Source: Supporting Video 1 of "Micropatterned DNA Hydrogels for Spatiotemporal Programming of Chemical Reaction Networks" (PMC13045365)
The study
The authors print arrays of DNA-carrying hydrogel posts in microfluidic channels, as cell-free stand-ins for communicating cells, and test how spatial arrangement affects DNA strand displacement reactions. No living cells are filmed.

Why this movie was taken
It tests a uniform array given two inputs at different places. Each channel (5 × 5 × 0.2 mm) holds 12 × 12 identical posts, about 200 µm wide, 310 µm spacing. Posts carry an ATTO594-labelled strand, initially quenched. Activator DNA is designed to displace the quencher strand (bright post); Inhibitor DNA carries a quencher and can bind posts in either state (dark post). 1 µL of each (56 µM) was placed at an inlet without pressure, Inhibitor first, Activator within 30 s. Left panel: Activator top left, Inhibitor top right (adjacent). Right panel: Activator top left, Inhibitor bottom right (opposite). Outer square, channel; inner square, imaged area. Widefield fluorescence, background-corrected, shown in false colour (brighter is more fluorescence). Each panel has its own clock in minutes, starting at 2 min. Scale bars 1 mm.

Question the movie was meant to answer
How does post fluorescence change over space and time, and does it depend on where the two inputs are added?

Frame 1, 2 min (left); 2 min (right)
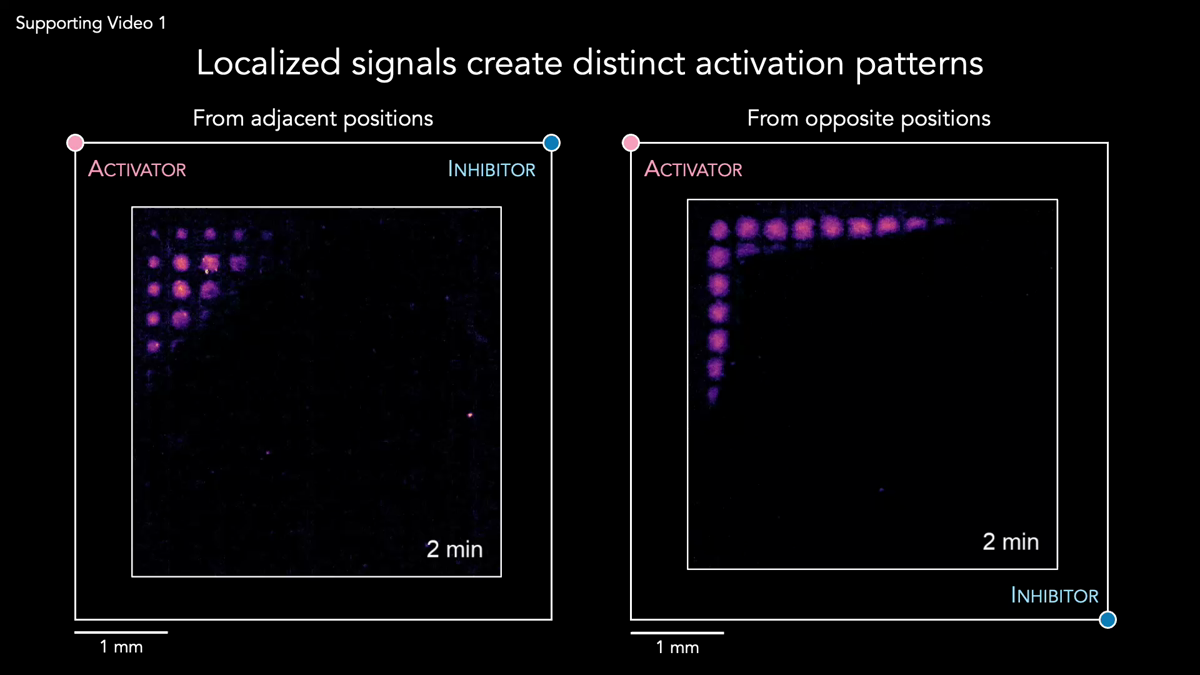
The system is a cell-free stand-in for a field of communicating cells: identical hydrogel posts hold an anchored ATTO594 strand, and dissolved DNA inputs carry messages between them. Each post starts quenched. Activator is designed to displace the quencher strand and free the dye, while Inhibitor brings a new quencher and can bind a post whether or not it has been activated. Since all posts are alike, any pattern must come from where and when each input arrives. The experiment asks whether moving the Inhibitor source changes that pattern.

At 2 min, activation has already begun on the Activator side of both channels. With adjacent inputs, a compact wedge of posts is lit near the Activator corner. With opposite inputs, activated posts instead line the two array edges that meet at that corner, and those just inside glow only on their outer side, as if Activator is entering from the margin. This reach of 2 mm or more is too far for DNA oligomers to diffuse in two minutes, so loading flow probably carried Activator along the edges. The remaining posts are dark, but darkness cannot distinguish posts not yet reached from posts already bound by Inhibitor.

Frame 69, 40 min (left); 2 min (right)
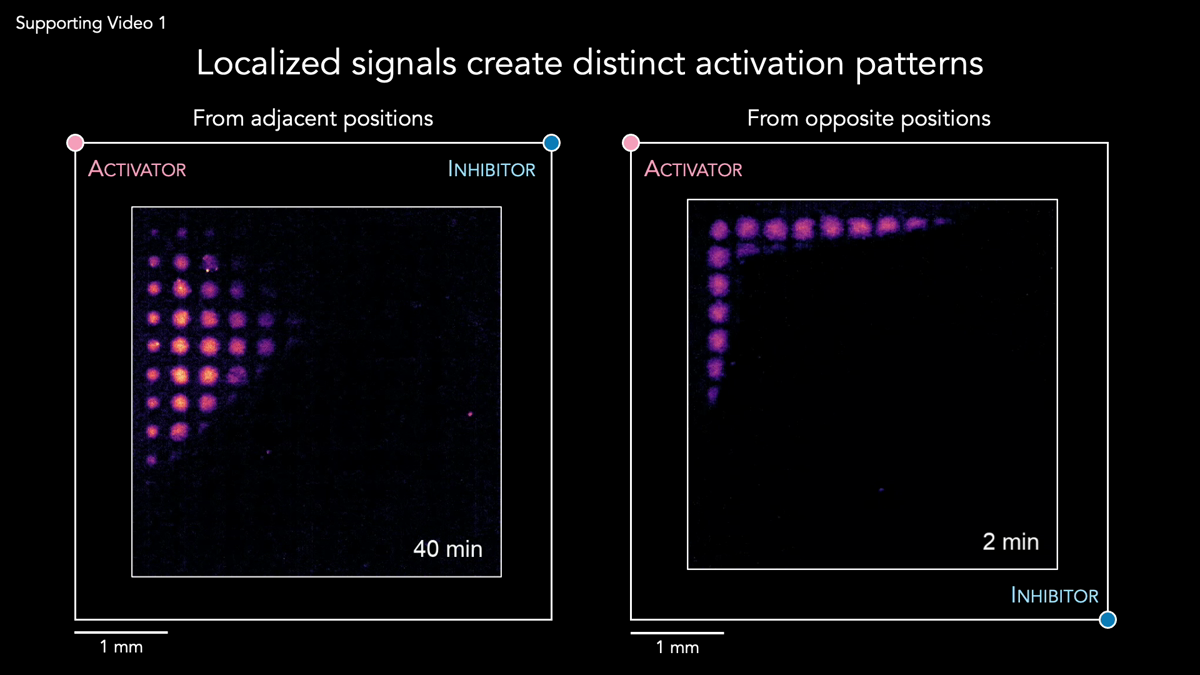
With adjacent inputs, two messages now compete: Activator keeps recruiting posts away from its corner while already activated posts nearest the Inhibitor side are silenced. Between 2 and 40 min the lit zone gains about four rows down the Activator-side edge, roughly 1.2 mm, and spreads inward. That pace suits diffusion of short DNA better than the initial loading flow. The front stays narrow, and some posts on it light first on their Activator-facing side, probably because anchored strands capture Activator as fast as it arrives.

Along the edge joining the two inlets, posts that were lit go dark again. The inner posts of the outermost row are already fading by 10 min, and in the next row a post that lit by 8 min is nearly dark by 24 min. Loss starting on the Inhibitor side points to Inhibitor binding activated posts. Photobleaching should dim posts everywhere, yet posts two or three rows farther from this edge brighten over the same interval. The activated domain therefore shifts away from the shared edge. The opposite-input clock remains at 2 min, so it offers no comparison yet.

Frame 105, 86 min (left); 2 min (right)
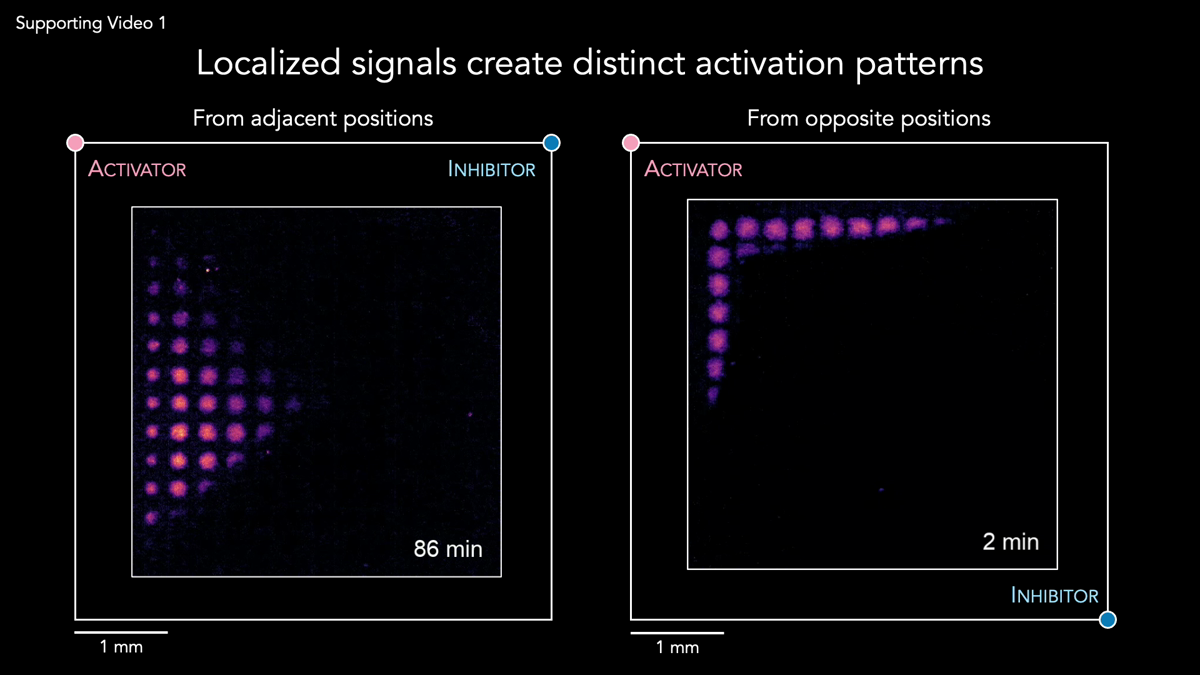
With adjacent inputs, the activated domain now travels through the array while the posts stay fixed, because Activator adds posts at one border as Inhibitor silences them at the other. From 40 to 86 min, activation gains about two rows (0.6 mm) along the Activator-side edge, slower than the four rows gained before. That suits diffusion over a growing distance, with posts capturing Activator on the way. The brightest posts and the inward-pointing tip also move two to three rows away from the shared edge, yet the tip reaches barely one column further in.

Inner posts at the tip's earlier level go nearly dark, while older activated posts in the same row, nearer the Activator edge, stay lit. Bleaching alone should not favour the newer posts, so this strengthens the case for Inhibitor. The inhibited border is graded, probably reflecting partial Inhibitor binding, whereas the activation front stays narrow.

The opposite-input clock is still at 2 min.

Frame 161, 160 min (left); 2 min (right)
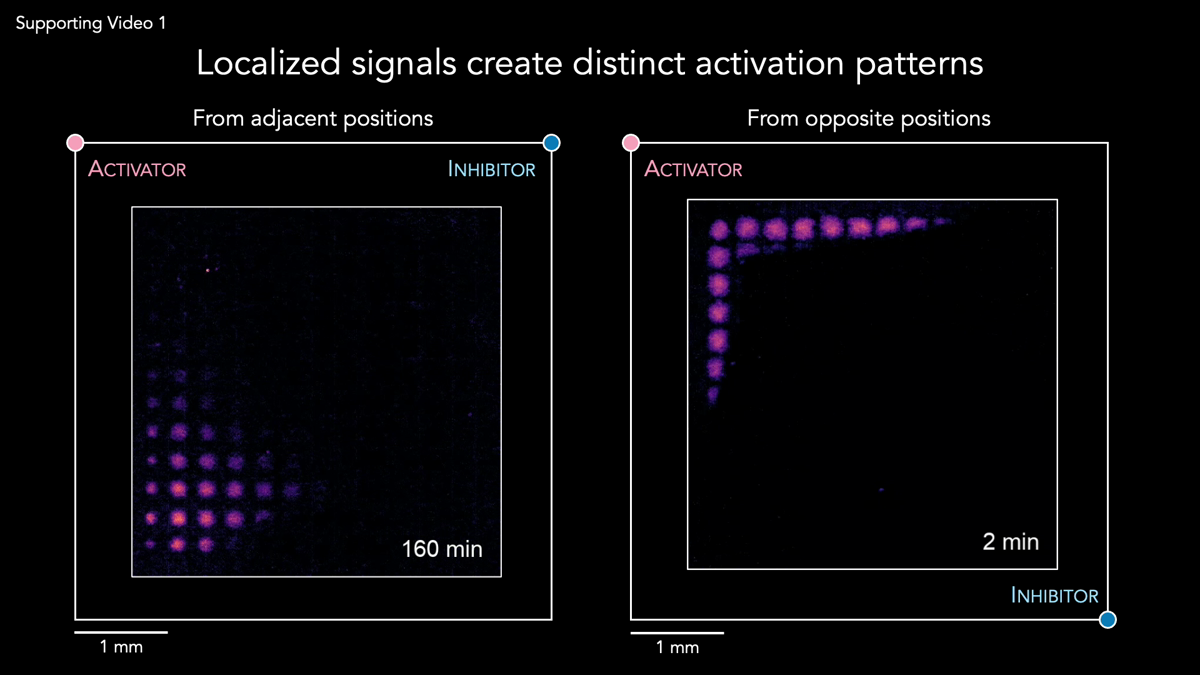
With adjacent inputs, Inhibitor is now overtaking Activator, so the activated domain shrinks and dims as it moves away from the inlets. From 86 to 160 min, about four rows on the inlet side fade to near darkness, while activation gains one row, the array's last, faint by 114 min and three posts wide by 160 min. Activator can now recruit no farther down that edge, only inward along the last row, where a fourth post is just appearing.

The tip shifts three rows (0.9 mm) but stays around the sixth column. Posts further in probably never light because Inhibitor occupied them before Activator arrived, confining Activator to its own side, although Activator capture by outer posts could also limit its reach. Peak fluorescence also falls, and rows lit later reach progressively lower maxima, suggesting a dwindling Activator supply and spreading Inhibitor. The last row is dimmer still, but the outermost posts on every side look smaller, so part of that is probably the posts themselves. Bleaching may add to the general dimming, but not to the row-by-row loss.

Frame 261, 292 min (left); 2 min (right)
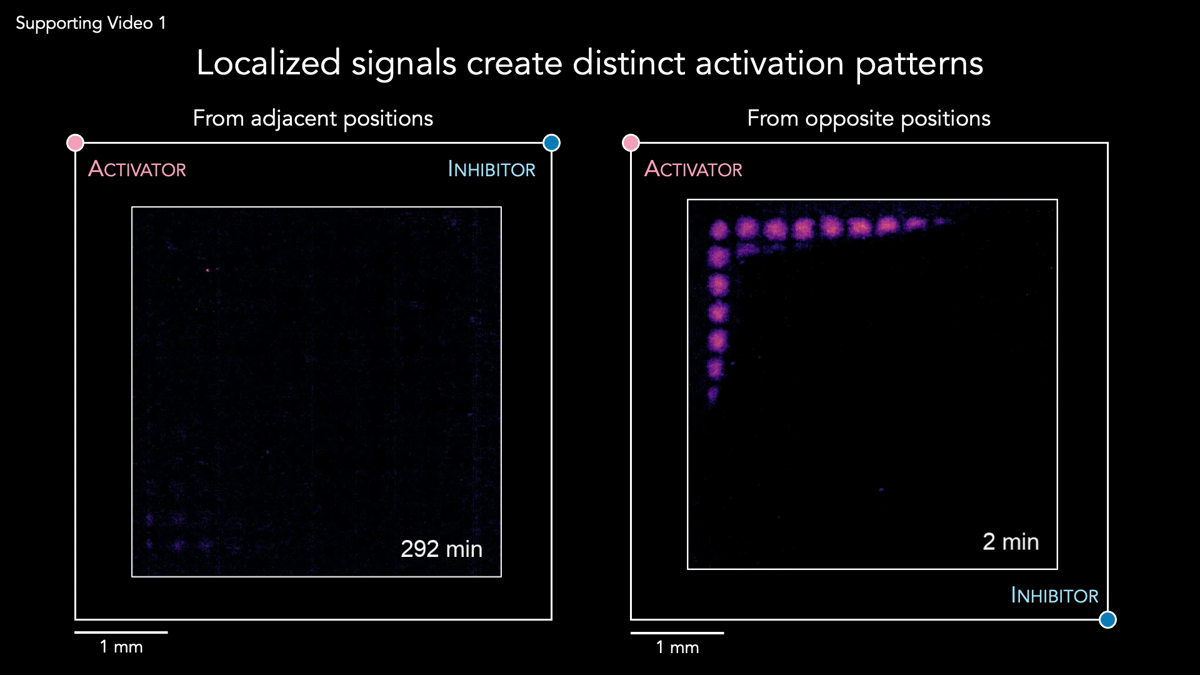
With adjacent inputs, Inhibitor almost completes its takeover, so activation proves to be a travelling pulse rather than a lasting state. Activator still recruits a few posts at first: the last row widens from three lit posts at 160 min to about seven, the innermost faint, by 226 min. Activator therefore kept renewing the domain inward along this row even after it had run out of posts farther down the edge. After that no further recruitment is visible, and the newly lit inner posts go dark.

Silencing keeps its order, inlet-side rows first and inner posts before those near the Activator edge, until only a few faint posts remain in the farthest corner at 292 min. Newer inner posts fading before older outer ones again argues against bleaching alone. No silenced post visibly relights, consistent with Inhibitor binding being the final step. These dark posts probably hold Inhibitor, so they are not back in their starting state.

The opposite-input clock remains at 2 min.

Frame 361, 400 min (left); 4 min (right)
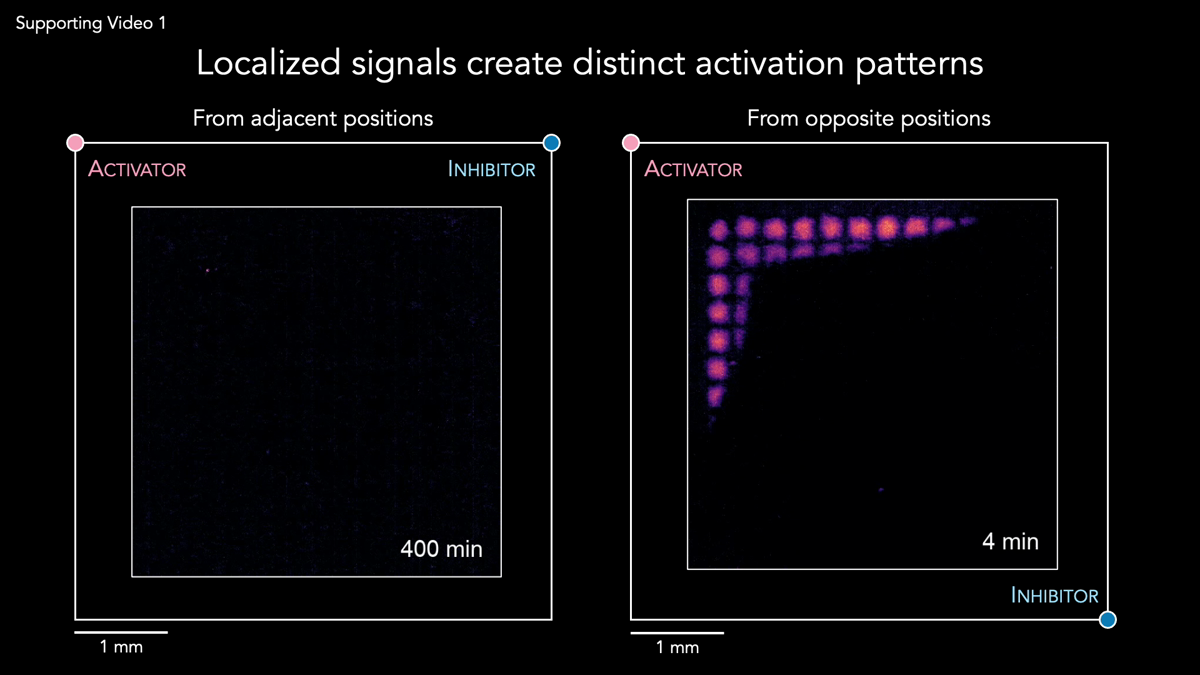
With adjacent inputs, the pulse has run to extinction. The last faint posts in the farthest corner are lost into background by about 358 min, and none relights by 400 min. Silencing therefore looks final on this timescale, as expected if Inhibitor stays bound, although darkness alone cannot show that every post carries it.

The opposite-input clock now advances, and Activator invades inward from both edges it lined at loading. Between 2 and 4 min the outer posts brighten as more anchored strands lose their quencher, and posts in the second row and second column light, many on their outer side first. The inward gain of one row or less and the roughly one-post extension along each edge (0.3 mm) are plausible for short DNA diffusing from a concentrated source, supporting flow delivery followed by diffusion with capture.

No lit post has gone dark; Inhibitor starts far from these posts, but could already be binding quenched ones unseen.

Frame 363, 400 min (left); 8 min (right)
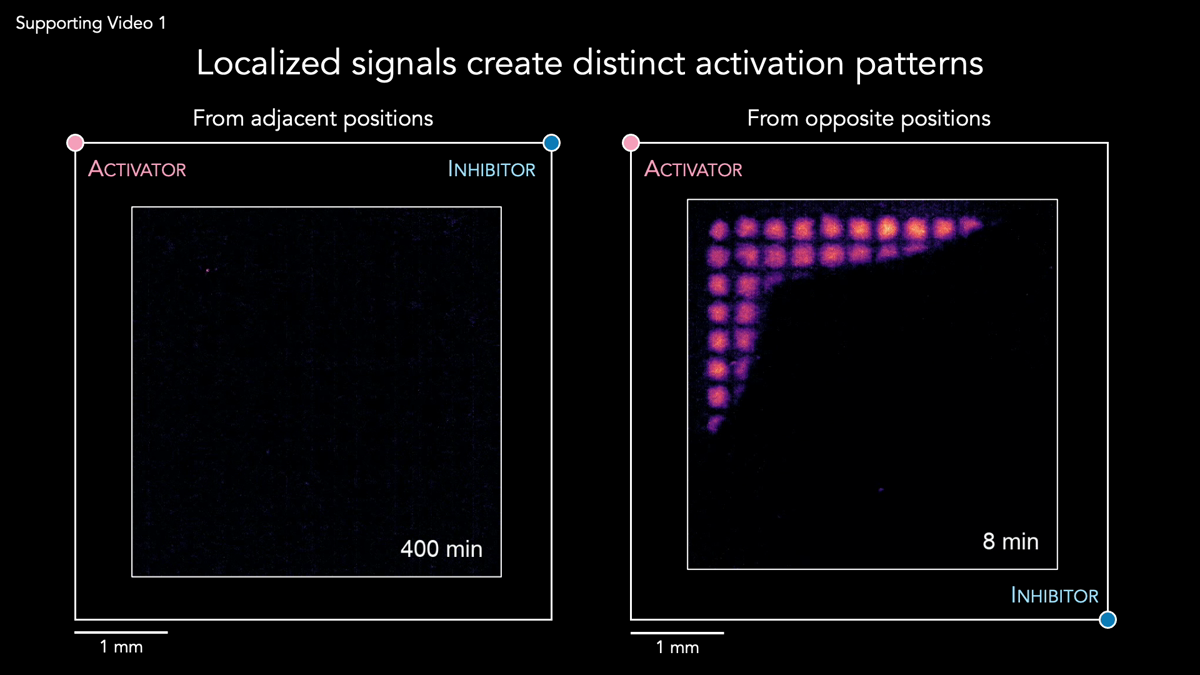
With opposite inputs, Activator keeps invading from the edges, converting posts one layer at a time. Between 4 and 8 min, partly lit posts in the second row and second column fill in, more posts along both layers switch on, and the third row starts to glow on its outer side near the Activator corner. The front advances inward by up to about one row (0.3 mm) and stays narrow, as expected if anchored strands capture Activator while it diffuses in.

The lit edges lengthen too, by about one post on the longer arm and somewhat less on the shorter. The front tapers toward these ends, probably because loading flow left less Activator there. The corner post brightens by only about a tenth and stays dimmer than posts midway along the longer arm, which still gain. It may have few quenched strands left to convert, although uneven illumination or strand loading could also limit its brightness.

No lit post has faded, so Inhibitor's effect remains unseen.

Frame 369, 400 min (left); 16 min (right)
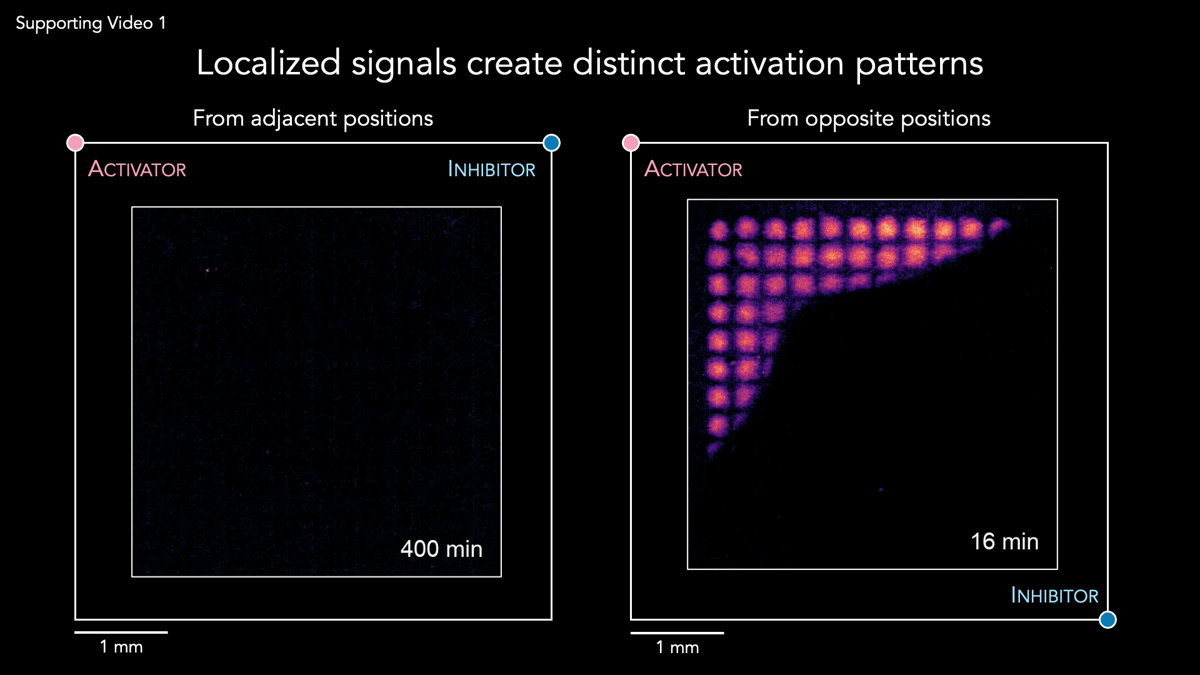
With opposite inputs, Activator keeps converting posts inward, but the front is slowing. Between 8 and 16 min, posts fill in along the second row and second column, and much of the third layer lights, usually on its outer side first. The gain is about one layer (0.3 mm) in eight minutes, compared with up to one layer in the previous four. Slowing is expected when short DNA diffuses farther from its source and anchored strands capture it on the way. Activator also extends about one post along each edge, so loading flow set the L shape and diffusion with capture is now broadening it.

Newly filled second-row posts midway along the edge become brighter than older posts near the Activator corner, which have levelled off. Full conversion alone should give equal plateaus, so uneven illumination or strand loading now looks more likely to contribute.

No lit post is clearly silenced; the activated domain is still purely expanding, consistent with Inhibitor starting at the far corner.

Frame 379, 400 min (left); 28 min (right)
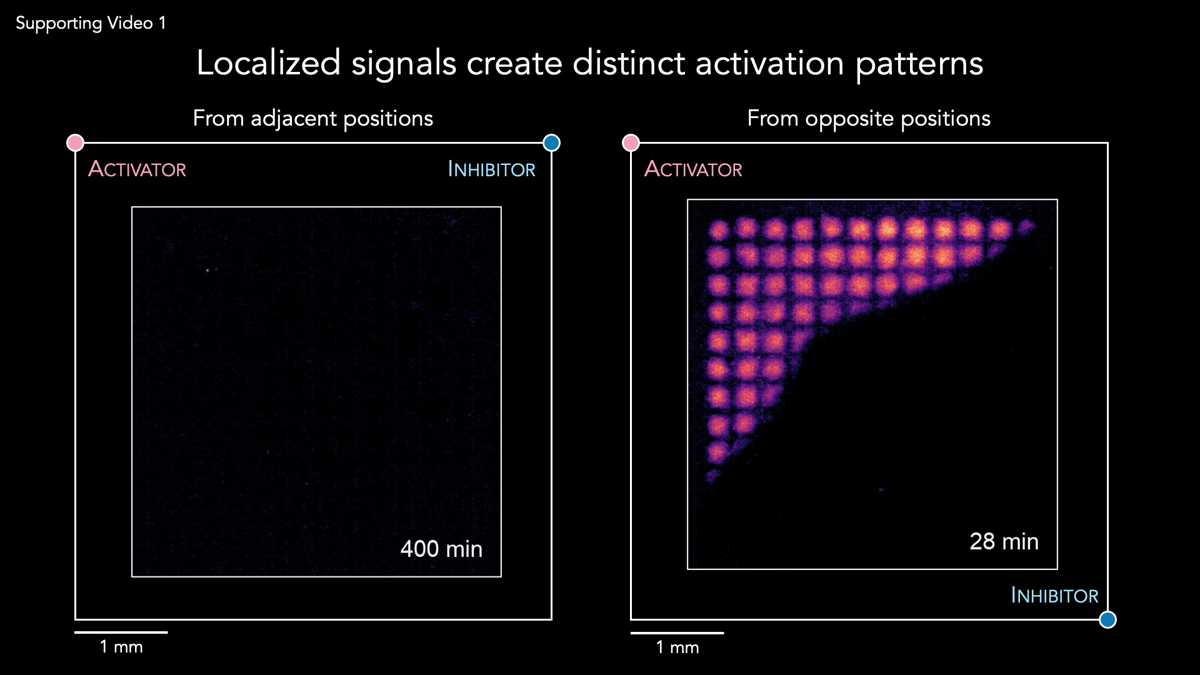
With opposite inputs, Activator is still recruiting posts, but each new layer takes longer. Over these 12 min the partly lit third-row and third-column posts largely fill in, and the fourth layer begins to light next to them, a gain of about one layer (0.3 mm) that earlier took eight minutes. This slowing continues to fit diffusion with capture.

Posts in the inner angle of the L light next to both arms, where Activator can arrive from two sides, so the notch fills and moves inward. Along the edges, Activator gains about one post, reaching the last post of the longer arm and the tenth of the shorter. That unequal reach probably remains from loading.

Posts near the Activator corner stay at their plateau, while lit posts nearer the front hold or gain fluorescence. No lit post is clearly silenced, so Inhibitor, if it has bound the dark posts ahead, is not yet visibly halting the front. The adjacent-input array stays dark at its final frame.

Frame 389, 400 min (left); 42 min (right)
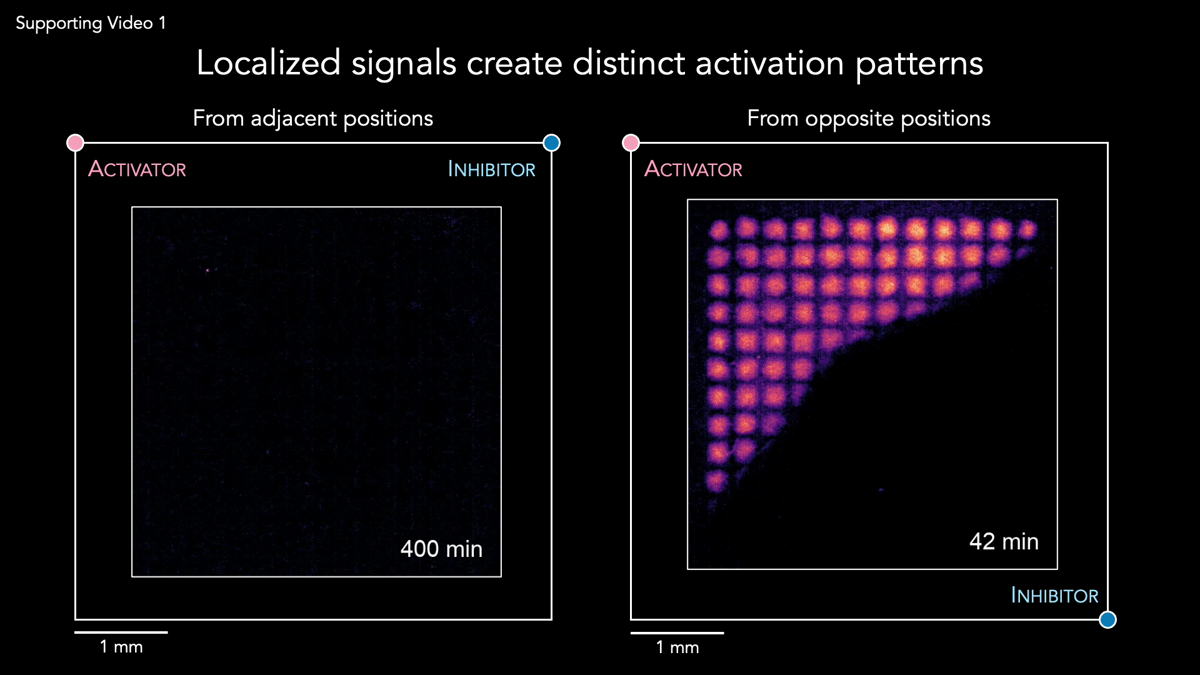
With opposite inputs, Activator still advances toward the Inhibitor corner, but more slowly. Over these 14 min most partly lit front posts fill in and the next ones begin to glow on their Activator-facing side, a gain of about one layer or slightly less (up to 0.3 mm). Activator also fills the last post of the longer arm, starts on the post behind it, and fills the tenth post of the shorter arm. The shorter arm's eleventh post shows at most a trace.

The inner angle of the L keeps moving inward, so the front is losing its loading-flow shape as diffusion smooths it.

Input placement now matters clearly. By 40 min the adjacent-input array had silenced posts near Inhibitor, whereas here no lit post visibly fades by 42 min. Inhibitor probably has farther to travel and many quenched posts to bind before meeting activated ones. Its binding to dark posts may contribute to the slowing, but longer diffusion and capture of Activator explain it equally well.

